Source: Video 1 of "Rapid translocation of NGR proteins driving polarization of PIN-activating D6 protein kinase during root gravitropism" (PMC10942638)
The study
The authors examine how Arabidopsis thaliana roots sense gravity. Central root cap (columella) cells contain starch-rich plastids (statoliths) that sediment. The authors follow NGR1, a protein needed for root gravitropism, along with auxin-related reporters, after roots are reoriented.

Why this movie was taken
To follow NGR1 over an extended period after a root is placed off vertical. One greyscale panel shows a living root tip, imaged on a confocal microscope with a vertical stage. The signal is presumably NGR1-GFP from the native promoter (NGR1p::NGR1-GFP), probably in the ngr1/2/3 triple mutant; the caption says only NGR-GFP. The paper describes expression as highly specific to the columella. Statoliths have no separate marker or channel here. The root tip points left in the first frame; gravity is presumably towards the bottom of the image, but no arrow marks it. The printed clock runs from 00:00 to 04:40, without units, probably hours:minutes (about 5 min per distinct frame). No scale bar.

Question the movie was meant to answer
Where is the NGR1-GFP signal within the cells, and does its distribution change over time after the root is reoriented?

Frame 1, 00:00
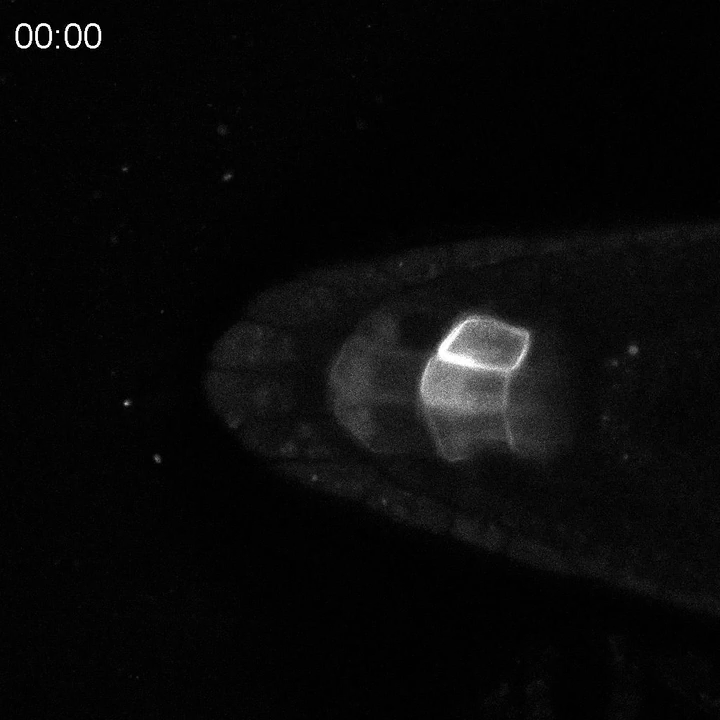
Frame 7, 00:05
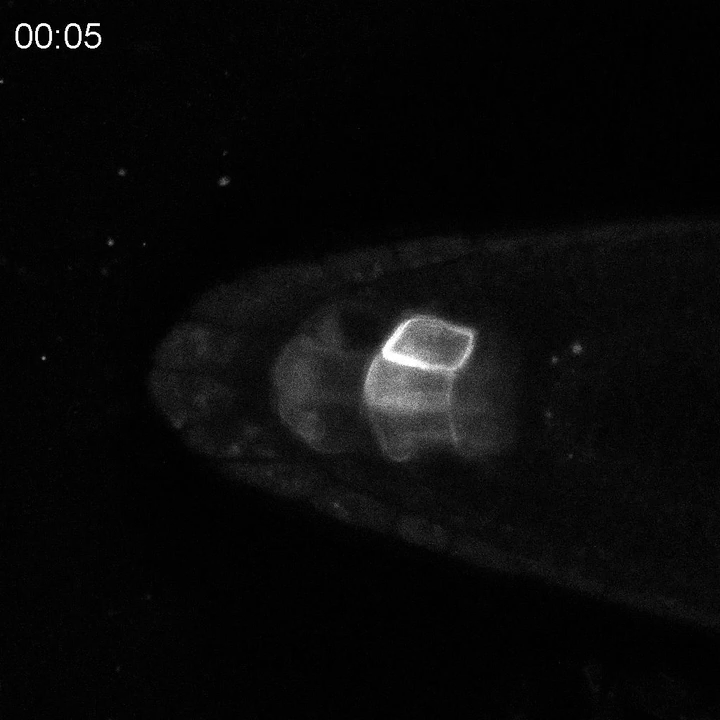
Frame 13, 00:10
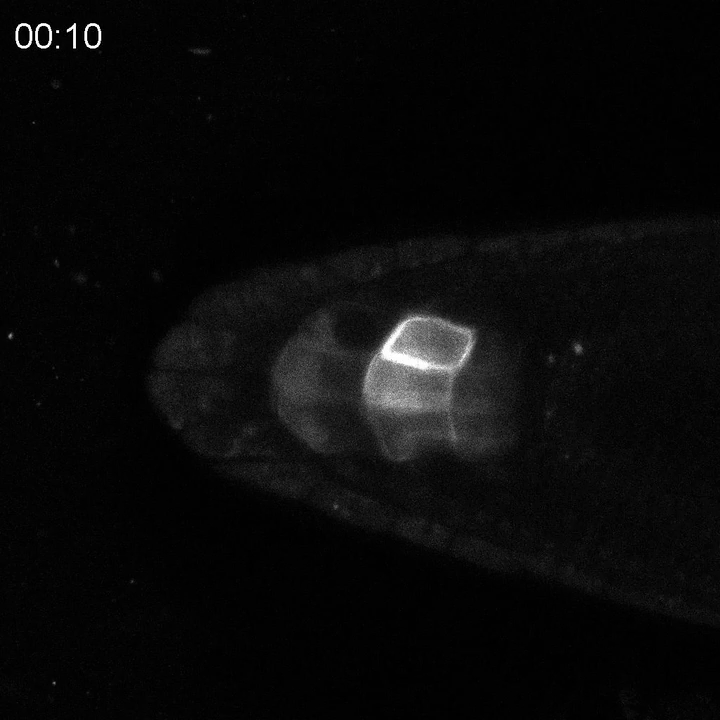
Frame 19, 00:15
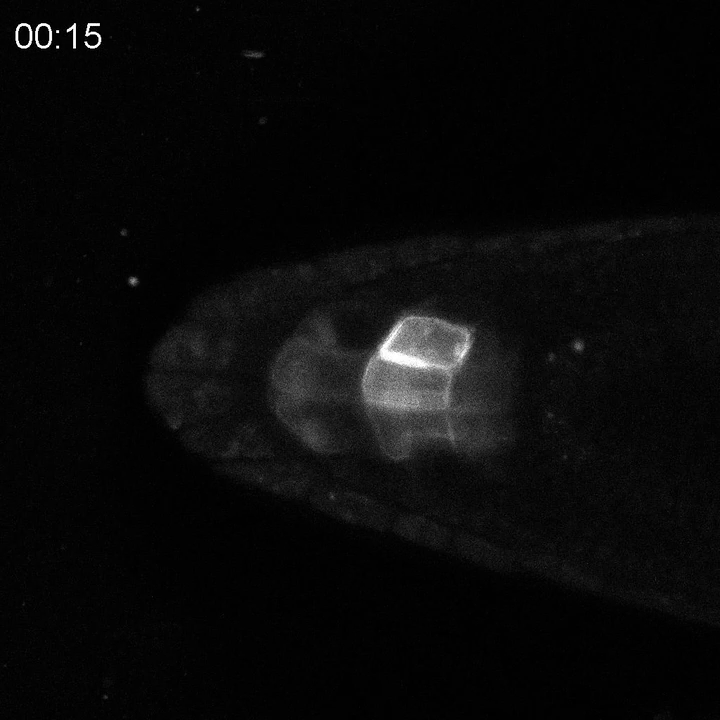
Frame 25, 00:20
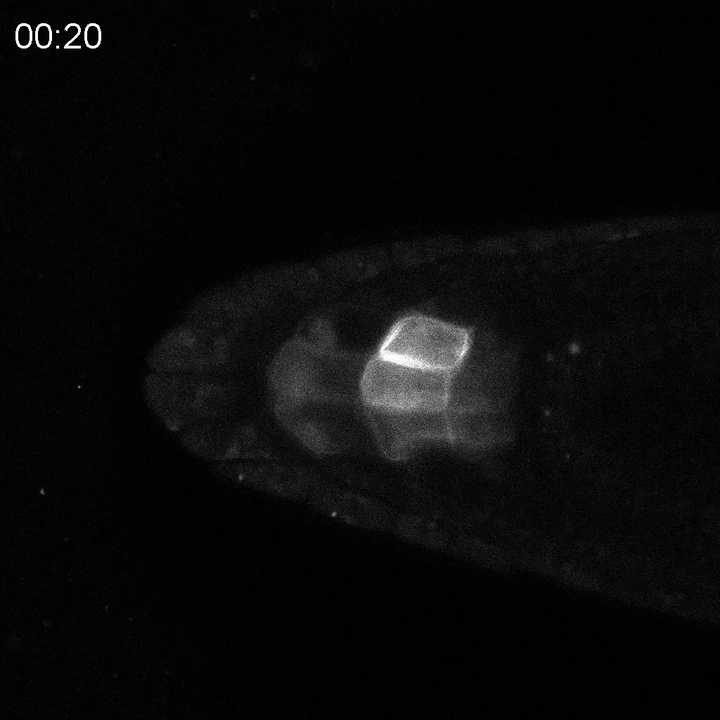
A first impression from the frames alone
NGR1 occupies only part of the lower face, in two successive cells, and this sub-domain stays put while the root turns by about 50°. Seen: the strongest line does not run the whole length of the lower face. It starts at the tipward-lower corner and fades toward the rootward half, in the first bright cell and again in the middle cell that dominates later. Its place within the cell hardly changes as the axis turns. Inference: a simple 'lower side' rule would fill the face evenly. A short patch could be the footprint of settled statoliths, a lower-side signal added to a persistent tipward one, or a scaffolded domain that no longer needs continual gravity input. Persistence alone cannot separate these, because the tipward-lower corner remains a gravitationally low region throughout the bend. The shared wall also mixes signal from two cells.

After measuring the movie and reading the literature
Gravity protein marks half a cell's lower side
In 2 of the 3 gravity-sensing root cells that could be measured in one root, the protein NGR1 is brightest along about the tip-facing half of the lower side, and in the one cell followed through most of the bend this patch stays nearly in place while the root tip turns by about 50 degrees.

Columella cells sense gravity when starch-filled statoliths settle on their lower side; NGR1 sits on statoliths and nearby plasma membrane. The first reader saw NGR1 fill only the tipward part of the lower face in two cells, and stay put as the root bends.

What this movie cannot test comes first: it has no statolith channel, z-stack or starchless control, and gravity is unmarked. The cause is therefore inferred throughout.

The pattern itself is real, in 2 of 3 measurable cells of one root. After registration and with wall corners excluded, the tipward half carries 2.3-2.7 times the rootward signal in the first cell and 4.4-7.2 times in the middle cell over local background, or about 1.3-1.4 times over image background. The third cell is labelled along its whole lower face. Persistence rests on the middle cell alone: over 50 degrees its edge stays at 0.495 +/- 0.032 of the face, creeping slightly tipward. The first cell is in focus for only 3 degrees of turning. Focus drift explains part of the apparent succession between cells, and before frame 85 the middle cell shows no clear half-patch.

Tilt within the plane does not remove the contrast, but label lost outside the section cannot be excluded, and the shared wall mixes two cells.

One premise fails. The reader took the tipward-lower corner to be low throughout. In all 9 early images the first cell's lower wall slopes 11-14 degrees down toward the shoot side, with the root about 5 degrees above horizontal. If gravity is image-down, the patch lay slightly uphill. This is one cell, and a mounting tilt would remove it.

The paper gives an ordinary reading. Figure 2D shows untreated cells with NGR1 on the tip end and the tipward part of the side walls, beside plastids. Turn such a cell on its side and a half-labelled lower face is expected, with statoliths resting near where they began. Figure 1B shows short lines beside statoliths after turning, and the text calls this a subdomain near the statoliths and says it persists, citing this movie. NGR1 also moves to a new lower side within minutes of a flip, which argues against a gravity-independent scaffold. A tipward bias that coexists with this is not excluded.

What I did not find in the paper is the measured extent, its small creep, and the early uphill position. The two closest 2023 papers could not be read.

Verdict: a real pattern, already described in substance by the source. The uphill position is the only loose end.

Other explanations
1. Optical: wall tilted out of plane, uneven focus, shared wall. About 15% as main cause. For: focus drift, no z-stack, double line at the middle cell's wall, clipping, strong dependence on background choice. Against: widening the integration from 5 to 14 px lowers but does not remove the contrast (2.74 to 2.30; 7.2 to 4.4). That handles in-plane spread only; it cannot rule out label lost above or below the section.
2. Fixed tipward polarity or a scaffold needing no gravity input. About 10%. For: uphill patch, small movement in 50 deg, tipward side-wall label in Figure 2D. Against: third cell lacks it; the paper shows NGR1 moving to the new lower side within minutes of a flip. This cannot be separated from statolith retention here.
3. Gravity not image-down by at least about 14 deg: would remove the uphill paradox. No arrow; protocol of vertical then 90 deg favours image-down. Untestable.
4. Bleaching or repeated frames: repeats removed; the middle-cell patch brightens over time, so bleaching does not create it. Clipping lowers the measured contrast.

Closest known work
PMC10942638 (source, opened) is nearest: same movie, states statolith-proximal subdomain and its persistence; shows partial side-wall label. Left as new: only the measured extent in 2 of 3 cells, its small creep in 1 cell, and the early uphill position in 1 cell.
PMC6941992 Furutani 2020 (opened, passages): LZY3-mCherry on the lower PM of lateral-root columella repolarises with amyloplasts after 180 deg; different paralogue and organ, no half-face patch in the passages read.
PMC12646229 (opened, passages): PIN polarity scales with angle and statolith sedimentation; not NGR1.
Unread: Chen 2023 (PMC10615846, not in the collection) and Nishimura 2023 (not found); both on LAZY transfer from statoliths to PM and may already show this.

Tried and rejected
Same patch in every cell: rejected, 1 of 3 lacks it. Shift from lower face to tip face of the middle cell as the root turns: only 0.66 to 0.72. Treating the top cell as one cell throughout: rejected, outline changes with focus. D6PK as cross-movie repeat: short segments seen, cell outlines too faint to measure. PIN3 as full-face reference: overlapping cells, not measured. Wider FWHM in the tipward half as evidence for statolith signal: dropped, the window included the corner.

